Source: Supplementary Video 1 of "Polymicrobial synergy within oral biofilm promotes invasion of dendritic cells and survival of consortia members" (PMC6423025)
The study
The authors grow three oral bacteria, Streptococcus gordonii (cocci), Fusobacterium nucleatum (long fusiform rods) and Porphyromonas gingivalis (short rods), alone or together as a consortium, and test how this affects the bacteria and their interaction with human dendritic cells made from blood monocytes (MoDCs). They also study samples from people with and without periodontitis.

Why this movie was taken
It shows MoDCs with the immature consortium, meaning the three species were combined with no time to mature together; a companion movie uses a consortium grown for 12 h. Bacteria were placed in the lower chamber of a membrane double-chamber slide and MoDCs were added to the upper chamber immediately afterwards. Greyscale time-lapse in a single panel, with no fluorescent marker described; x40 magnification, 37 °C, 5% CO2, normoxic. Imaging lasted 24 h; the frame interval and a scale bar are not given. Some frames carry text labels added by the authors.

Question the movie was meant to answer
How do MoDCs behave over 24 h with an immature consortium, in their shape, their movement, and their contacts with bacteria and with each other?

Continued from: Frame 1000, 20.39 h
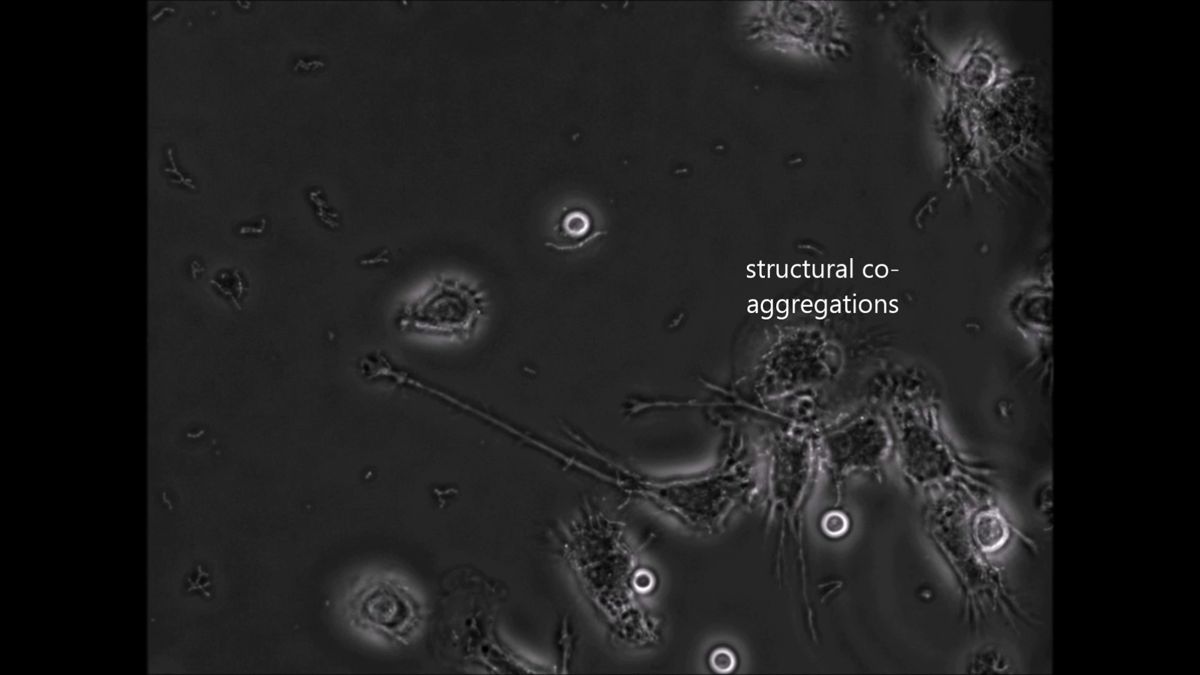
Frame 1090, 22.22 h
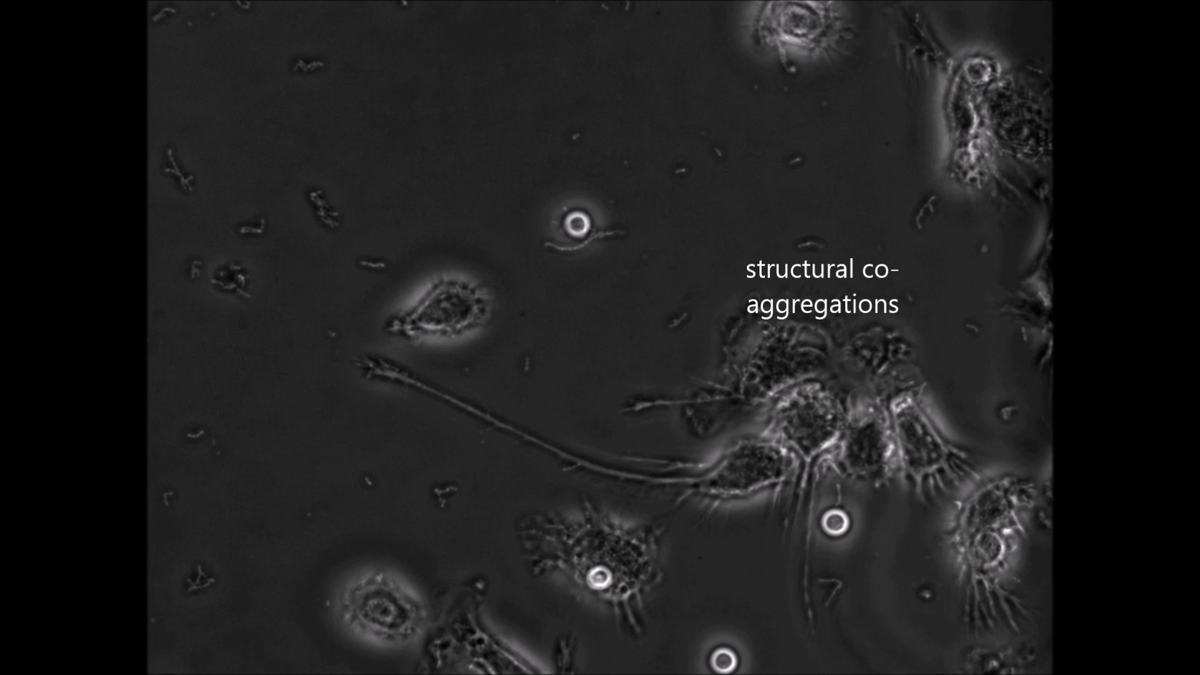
The MoDC network is contracting into a tighter knot, at the cost of contact at one end. The vesicle-filled cell shortens into a compact polygon by about 21.3 h, then moves up into the shared junction by 22.22 h as its rear fibres converge into a narrow bundle. The comb-bearing MoDC withdraws its upward front and draws in beside it, while its stalk lengthens and curves but stays anchored at the far end. The elongated MoDC is held in the same way: its own long process runs out of the knot to a splayed, almost stationary foot. Actomyosin contraction plus strong cell-cell adhesion would explain this compaction.

Between the knot and the lowest side-gathering MoDC a gap opens, so the network is still reversible. The upper side gathering also compacts, mostly after 21.9 h, leaving spiny processes behind.

The sphere-carrying MoDC spreads alone, and its sphere moves from the margin to over the body, again suggesting surface transport. The kinked bacterial chain stays where it was dropped. Most isolated chains remain uncollected, with little visible growth.

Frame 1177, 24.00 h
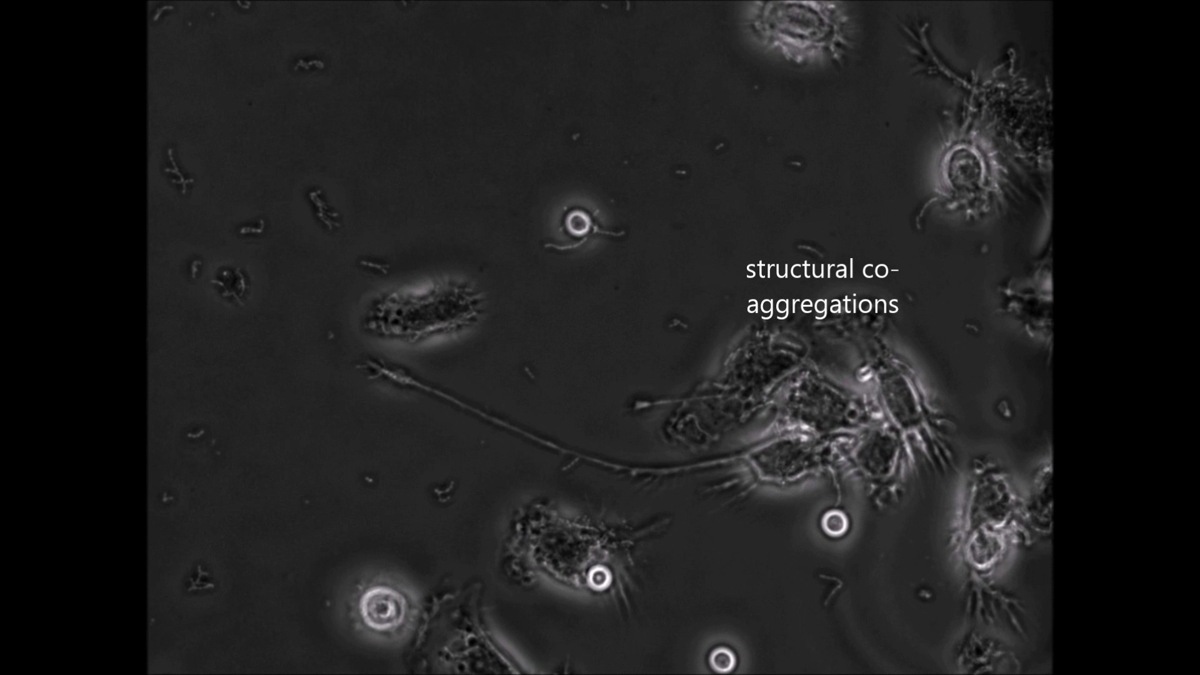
The MoDCs finish the day in a compact, close-fitting knot, probably held by cell-cell adhesion as actomyosin contraction draws them in. The vesicle-filled cell settles among its neighbours, and its long rear fibres disappear between about 23.4 and 23.7 h, by retraction or rupture. The comb-bearing MoDC moves deeper into the knot, stretching a thinner stalk whose far foot still holds. The elongated MoDC's anchored process now gives way slightly: its splayed foot shrinks to a knob and edges inward, as if this older adhesion is finally releasing.

Membrane remodelling continues: a granular patch beside the label thins into a strand as the adjacent MoDC elongates, while a broad lobe spreads on the opposite flank. The gap to the lowest side-gathering cell persists.

Other cells still differ. The MoDC above the stalk elongates behind a lobe after 23.1 h; the lower round one loses its skirt late and becomes refractile. An upper side-gathering cell advances to a bacterial chain, then rounds without visible uptake. Most chains remain uncollected, including the kinked one dropped earlier, so aggregation hasn't cleared the bacteria.

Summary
Immature MoDCs adhere, sample their surroundings with actin-rich fronts, and later gather by protruding towards neighbours and contracting against adhesions. These mechanisms are inferred, because nothing molecular is labelled. In the first two hours, round cells flattened one by one, often within minutes, and contacts with bacteria were mostly brief. Around 2-6 h most MoDCs changed shape with little net travel and fine processes appeared, while drifting bacterial chains twice joined anchored ones and stayed (2.9, 5.4 h). By about 9 h bodies were compacting while branched processes persisted. Some of these were probably retraction fibres, since one cell left such fibres behind when it withdrew near 11.5 h. One pair in the side gathering stayed in contact from about 3.5 to 11 h, then parted. In the centre, lasting pairs formed from 12.8 h, and lobes reached clumps that then ceased to be separate, suggesting capture. A MoDC that entered from below from 12.6 h joined them; contacts linked into a chain by 17 h, a loose cluster by 19 h and a compact knot by 22-24 h. Single links could still break, even after seven hours. Many bacterial chains stayed uncollected and barely lengthened.

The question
The movie answers this partly. Shape is clear: round or flattened cells (0.00, 1.41 h) become process-bearing (6.55 h), then elongated with long stalks (15.61 h). Movement is mostly local remodelling, followed by directed-looking convergence. MoDC contacts progress from pairs (15.61 h) to one tight knot (24.00 h), while several cells remain outside it. Bacterial contact is less certain: clumps disappear at MoDC margins around 13.4 and 14.3 h, but uptake is unresolved, and another chain was dragged for about five hours and then left behind (19.9 h). Overlap across the chamber membrane cannot be excluded. "Mature DCs" and "co-aggregations" are the authors' labels. In the companion movie with the mature consortium, bacteria are far denser, most MoDCs stay round and refractile and only a few stretch out. With one field each, unequal bacterial density and no bacteria-free control, these behaviours cannot be attributed to consortium immaturity.

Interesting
Two MoDCs are pulled into the knot while long processes stay anchored: the comb-bearing cell's stalk reaches several cell lengths with an almost fixed foot (15.61, 24.00 h), and the elongated cell's process keeps a splayed foot until late. Their rear adhesions probably fail to release, perhaps recording a pull towards the knot. I am confident of the anchoring, less of the cause. Tests: image F-actin, vinculin and microtubules, inhibit myosin II, or cut a stalk by laser.

The vesicle-rich MoDC stays nearly in place for hours with a rim of clear compartments, the largest lasting from about 1.2 to 11.5 h, while it spreads lobes and fans. In immature dendritic cells, antigen uptake by macropinocytosis and fast migration are antagonistic (PMC4491822), so this may be a cell committed to sampling. A vacuole lasting that long is unlike a passing macropinosome, however. Confidence is low to moderate, from one cell. Tests: fluorescent dextran, EIPA, and labelled bacteria with a pH-sensitive dye.

The small spheres behave differently: one stays with its MoDC for 24 h, another swings on a tether until about 14.9 h and then rounds, and a third, stationary one is touched by a bacterial chain at about 3.9 h and is closely bordered by it from 14 h. They may be lymphocytes or dying cells. Confidence is low. Tests: CD3/CD19/CD14 staining, viability dye and species-specific FISH.

